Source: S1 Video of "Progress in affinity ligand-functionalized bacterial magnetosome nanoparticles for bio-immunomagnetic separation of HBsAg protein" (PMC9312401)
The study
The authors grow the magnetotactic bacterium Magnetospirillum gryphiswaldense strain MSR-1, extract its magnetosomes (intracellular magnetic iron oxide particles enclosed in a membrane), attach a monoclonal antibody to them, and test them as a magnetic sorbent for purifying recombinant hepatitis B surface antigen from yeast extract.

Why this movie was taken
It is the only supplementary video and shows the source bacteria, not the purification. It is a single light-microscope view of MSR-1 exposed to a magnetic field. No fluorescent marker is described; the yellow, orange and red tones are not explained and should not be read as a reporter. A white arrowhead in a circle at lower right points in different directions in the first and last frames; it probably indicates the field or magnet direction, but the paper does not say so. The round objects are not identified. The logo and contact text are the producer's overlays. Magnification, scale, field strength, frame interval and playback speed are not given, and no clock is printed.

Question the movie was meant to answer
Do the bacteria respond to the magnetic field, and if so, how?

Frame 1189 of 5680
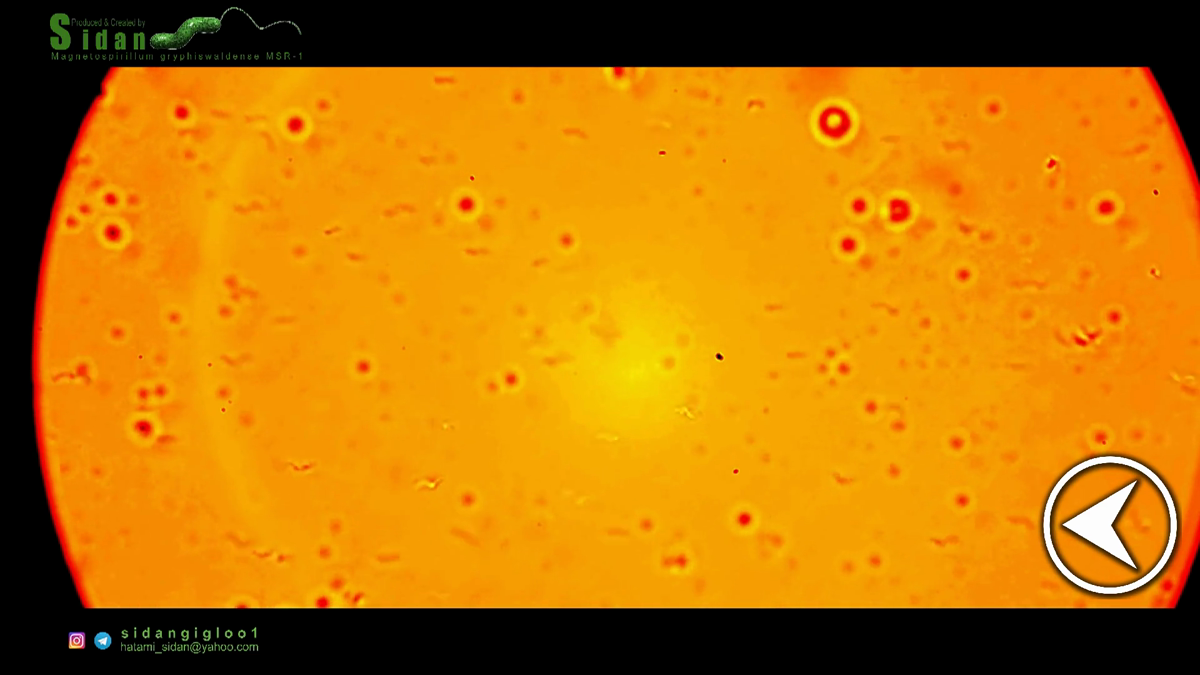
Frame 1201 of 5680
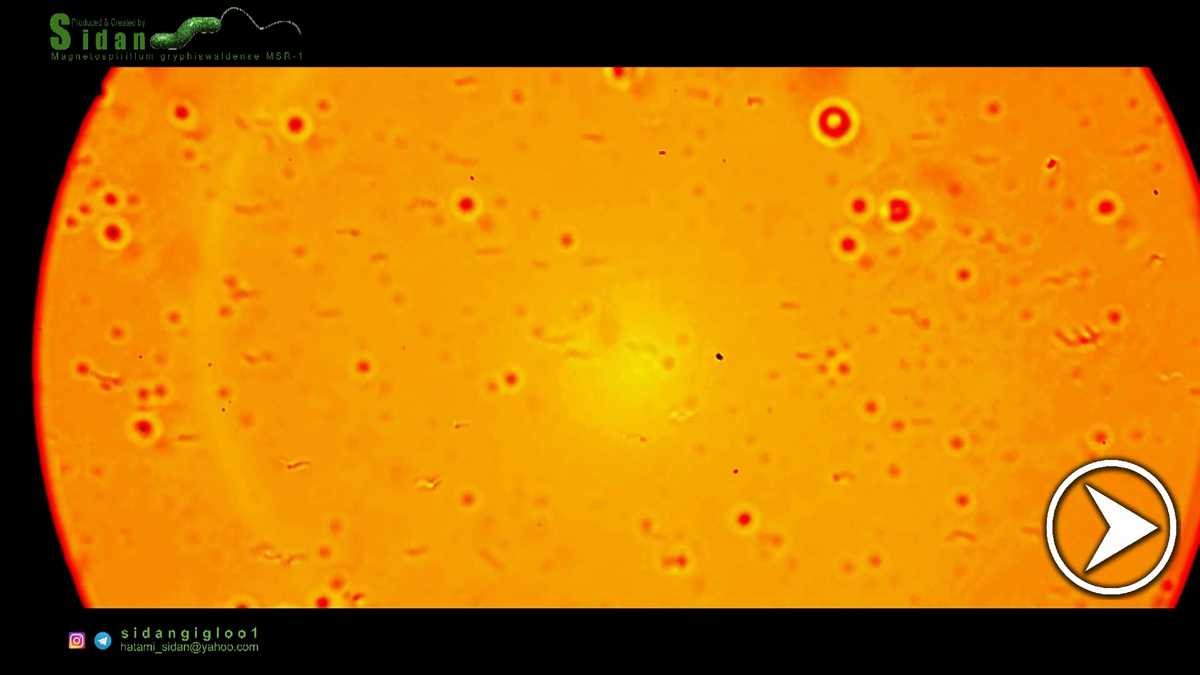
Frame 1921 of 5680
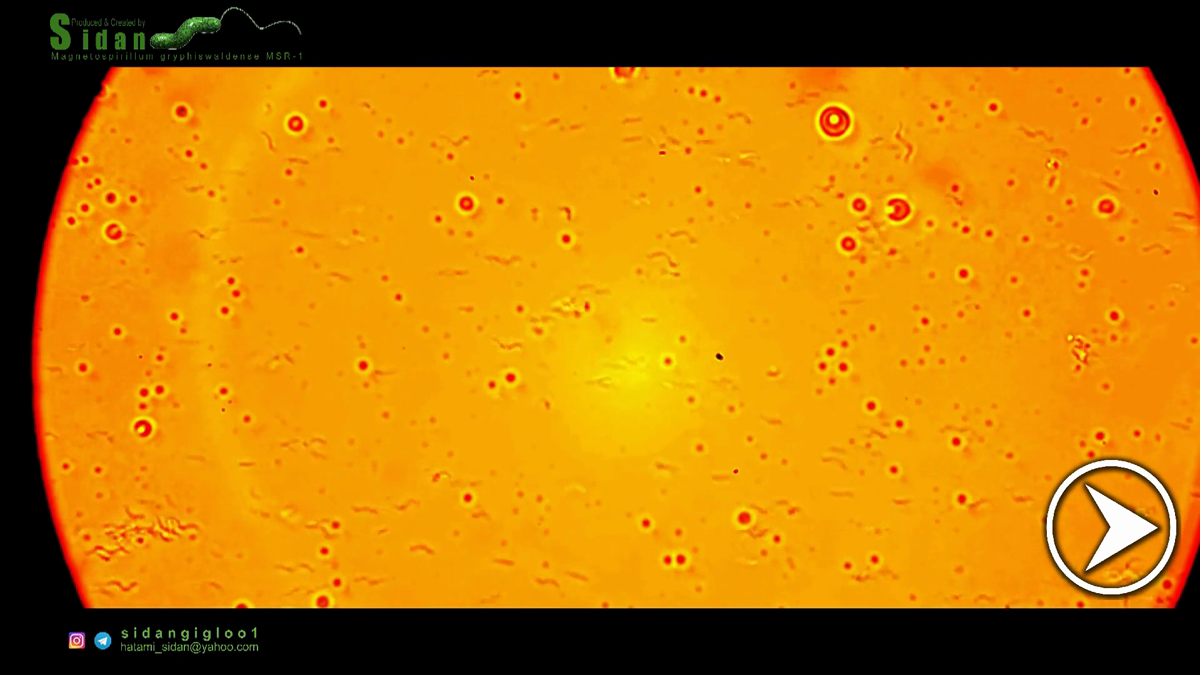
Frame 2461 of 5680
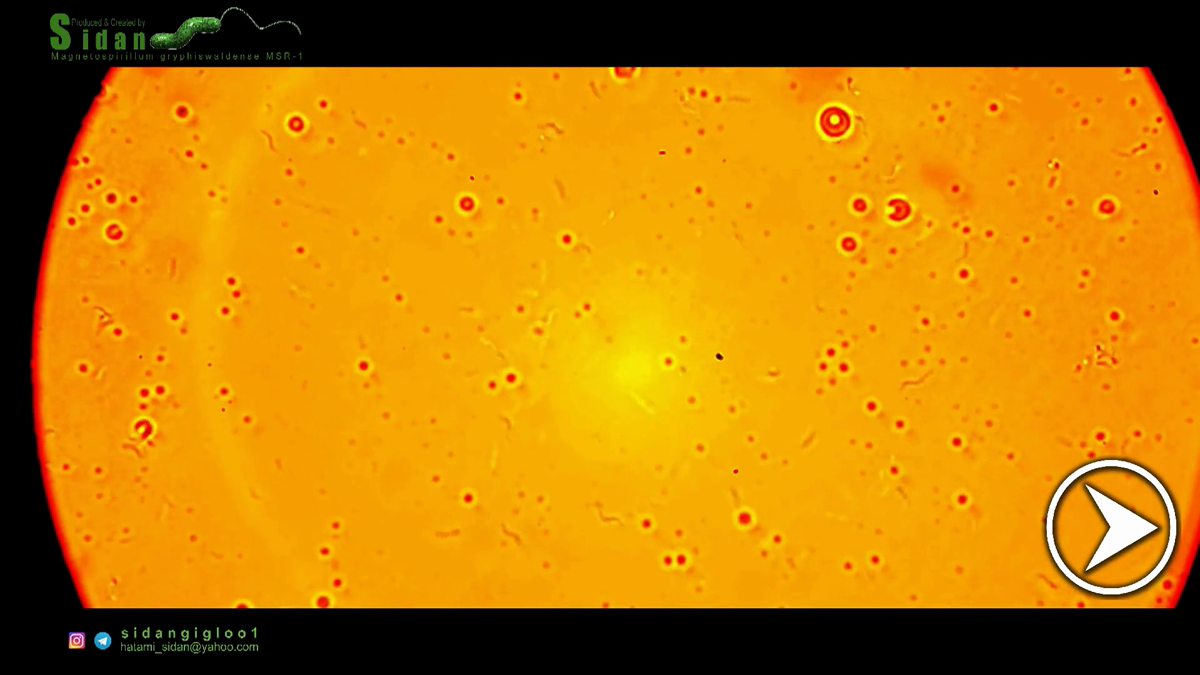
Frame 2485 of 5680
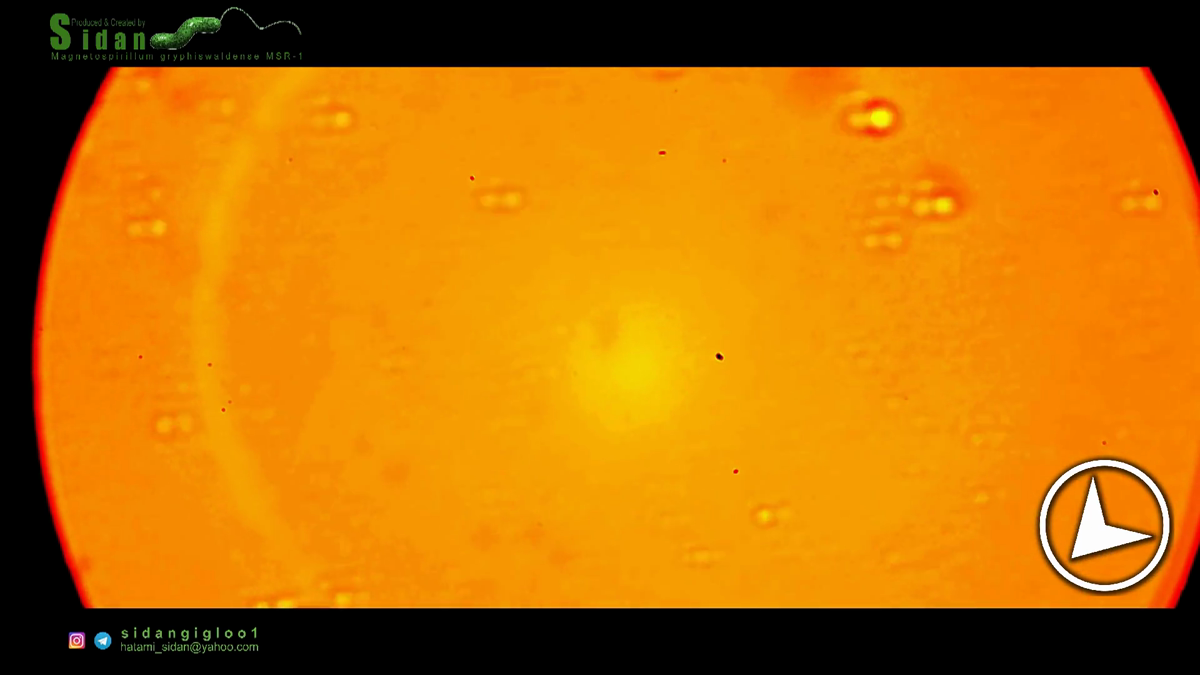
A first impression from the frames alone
The cells appear to turn in two ways: scrambled at the reversal, coherent at the turn of roughly a right angle. Seen: around frames 1051-1091 the cells lose their common axis and recover nearly the same line by about 1111, after which travel goes the opposite way. Around 3731-3760 the population instead swings past upright in one sense and stays largely aligned. The intermediate case (2431-2461) begins as a shared tilt and then scrambles. Established: torque on a dipole scales with the sine of its angle to the field, so a cell facing exactly backwards is at an unstable balance point and can swing either way, while a cell near 90 degrees has one short way round. Inference: the scrambling may be the visible trace of cells choosing clockwise or anticlockwise turns, so it need not mean the field vanished. The notes explain each event separately but do not draw this contrast. The field itself is unmeasured and the film may be cut at the later turn.

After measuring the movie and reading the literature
Magnetic bacteria: two scrambled turns, one coherent turn
In one film with three changes of an unmeasured magnetic field, swimming bacteria lost their common alignment at two changes (a reversal and a net turn of about 106 degrees) and wheeled round together at one (about 96 degrees), so turn angle alone does not explain the difference.

The tests that would settle the cause could not be run: every tenth frame is too sparse to follow single cells, the field is unrecorded, and there is no field-off control. The one check on the angle rule inside the film, turn 2, came out against it.

These bacteria carry a chain of magnets and turn like compass needles while they swim. The film has three field changes. Alignment is lost at two of three and kept at one of three.

At the first change alignment falls from 0.78 (frame 1031) to about 0.3 (1051-1061), below what aligned frames give at the same cell number in seven of seven sampled frames, 1041-1101. Focus is steady only for 1051-1071; later frames are less secure because of refocusing, and a second segmentation was noisy and suggests an earlier recovery. Travel is leftward before and rightward after.

At the third change, a net turn of 96 degrees, the axis swings from 64 to 164 degrees over 3721-3761 with alignment at 0.72-0.81. At 3731, 125 objects tilt one way and 2 the other. A brightness step follows, so a cut after that point is possible.

At the second change, a net turn of 106 degrees, alignment falls to 0.24-0.27 in three of three frames, 2441-2461, while beads are nearly still. Light and focus are then lost. Of two near-right-angle turns, one therefore scrambles. The field's path is unknown, and handling is a likely reason.

A simple dipole simulation makes steps near 100 degrees coherent and a 180-degree step scrambled. At the rate estimated from turn 3, the reversal should stay disordered for about two sampled frames, against six seen. A weaker, slowly changed or briefly absent field would account for that. The tilt at 1041 is even (9 v 11) but at 1051 is skewed (8 v 20), which does not favour an even left/right split. Axes have no head or tail, so these counts cannot show which way a cell turned.

The paper's video caption says only that the film demonstrates a response to the field. None of its six figures shows this experiment, and the supplement's text covers gels and blots. The mechanism is in print: in related AMB-1 each reversal gives a U-turn in which the cell picks left or right at random, and the U-turn method has been used on MSR-1.

Seen: two scrambles and one coherent swing in one film. Untested: the cause. What could be new is only a population comparison of angles, which this film does not establish. Interest is low.

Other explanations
1. Pure angle rule (180 scrambles, about 90 stays coherent). For: turns 1 and 3; simulation. Against: 1 of 2 near-right-angle turns scrambles, though its path is unknown; turn 1 lasts longer than predicted at the turn 3 rate. As the sole explanation 12%.
2. Field weak or absent while the magnet was moved. For: turn 2 handling signs; long turn 1 disorder; a simulated 50-frame field-off scrambles equally well. Against: needs fast diffusion (about 0.02 rad^2 per frame or more) to lose order in 20 frames; a cw excess persists at turn 2, which suggests torque in part; no field record. Main cause of turn 1 about 40%, turn 2 about 55%.
3. Field passing out of the image plane. For: moving elongated objects fell 31 to 16 (1051-1061) and 72 to 34 (2431-2461). Against: median length of those found does not fall at 1051-1071 (21-23 px), but the detector selects elongated objects, so this is inconclusive. 20% as a contributor.
4. Focus or segmentation artefact. For: real from 1081 and at 1151; a check is noisy. Against: flat sharpness and mixed axes at 1051-1071, resampling test. 5% for the whole effect.
5. A cut at turn 3 fakes coherence. For: brightness step. Against: 125 v 2 tilt at 3731, before the step; same beads after. 20% that a cut exists; 5% that coherence is false.

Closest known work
PMC3861366 (opened at relevant passages), Magnetospirillum magneticum AMB-1: on each field reversal the cell makes a U-turn of 180 degrees, 'each time choosing a random direction (left or right)', with the overdamped dipole (Bean) equation and thermal noise. Same: the proposed mechanism, in a related species, with single-cell tracks. Differs: known applied fields; the passages read do not compare population order at 90 and 180 degrees. That comparison is all that would be left as new, and this film does not establish it.
PMC13141824 (opened at passages): U-turn method under an alternating field, automated; states that it was previously used for MSR-1. Same: reversal turning. Differs: measures magnetic moment and speed.
PMC5472611 (abstract only): magnetic moment of single MSR-1 cells by magnetic tweezers; the abstract does not address turning sense.
PMC6817740 (abstract only): MSR-1 controlled in a microchannel for hours; not population order.

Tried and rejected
Single-cell turning sense: not tracked, because displacement between decoded frames is comparable to cell spacing. Displacement peak-picking failed (zero-displacement residual, scattered peaks); replaced by cone counts, weak in windows 2341-2431 and 3641-3721. Negative cos component as a flip signature (-0.37 [-0.60, -0.12], n16 at 1071) rejected: one frame, small n. Cell length as an out-of-plane test: inconclusive. Registered re-segmentation shows the scrambles at turns 1 and 2 and coherence at turn 3, but disagrees at 1061 (0.59), 1101 (0.83, n9) and 2451 (0.46). Tilt-sense counts as a left/right test: not decisive, since axes have no head or tail. The simulation is two-dimensional with assumed parameters.

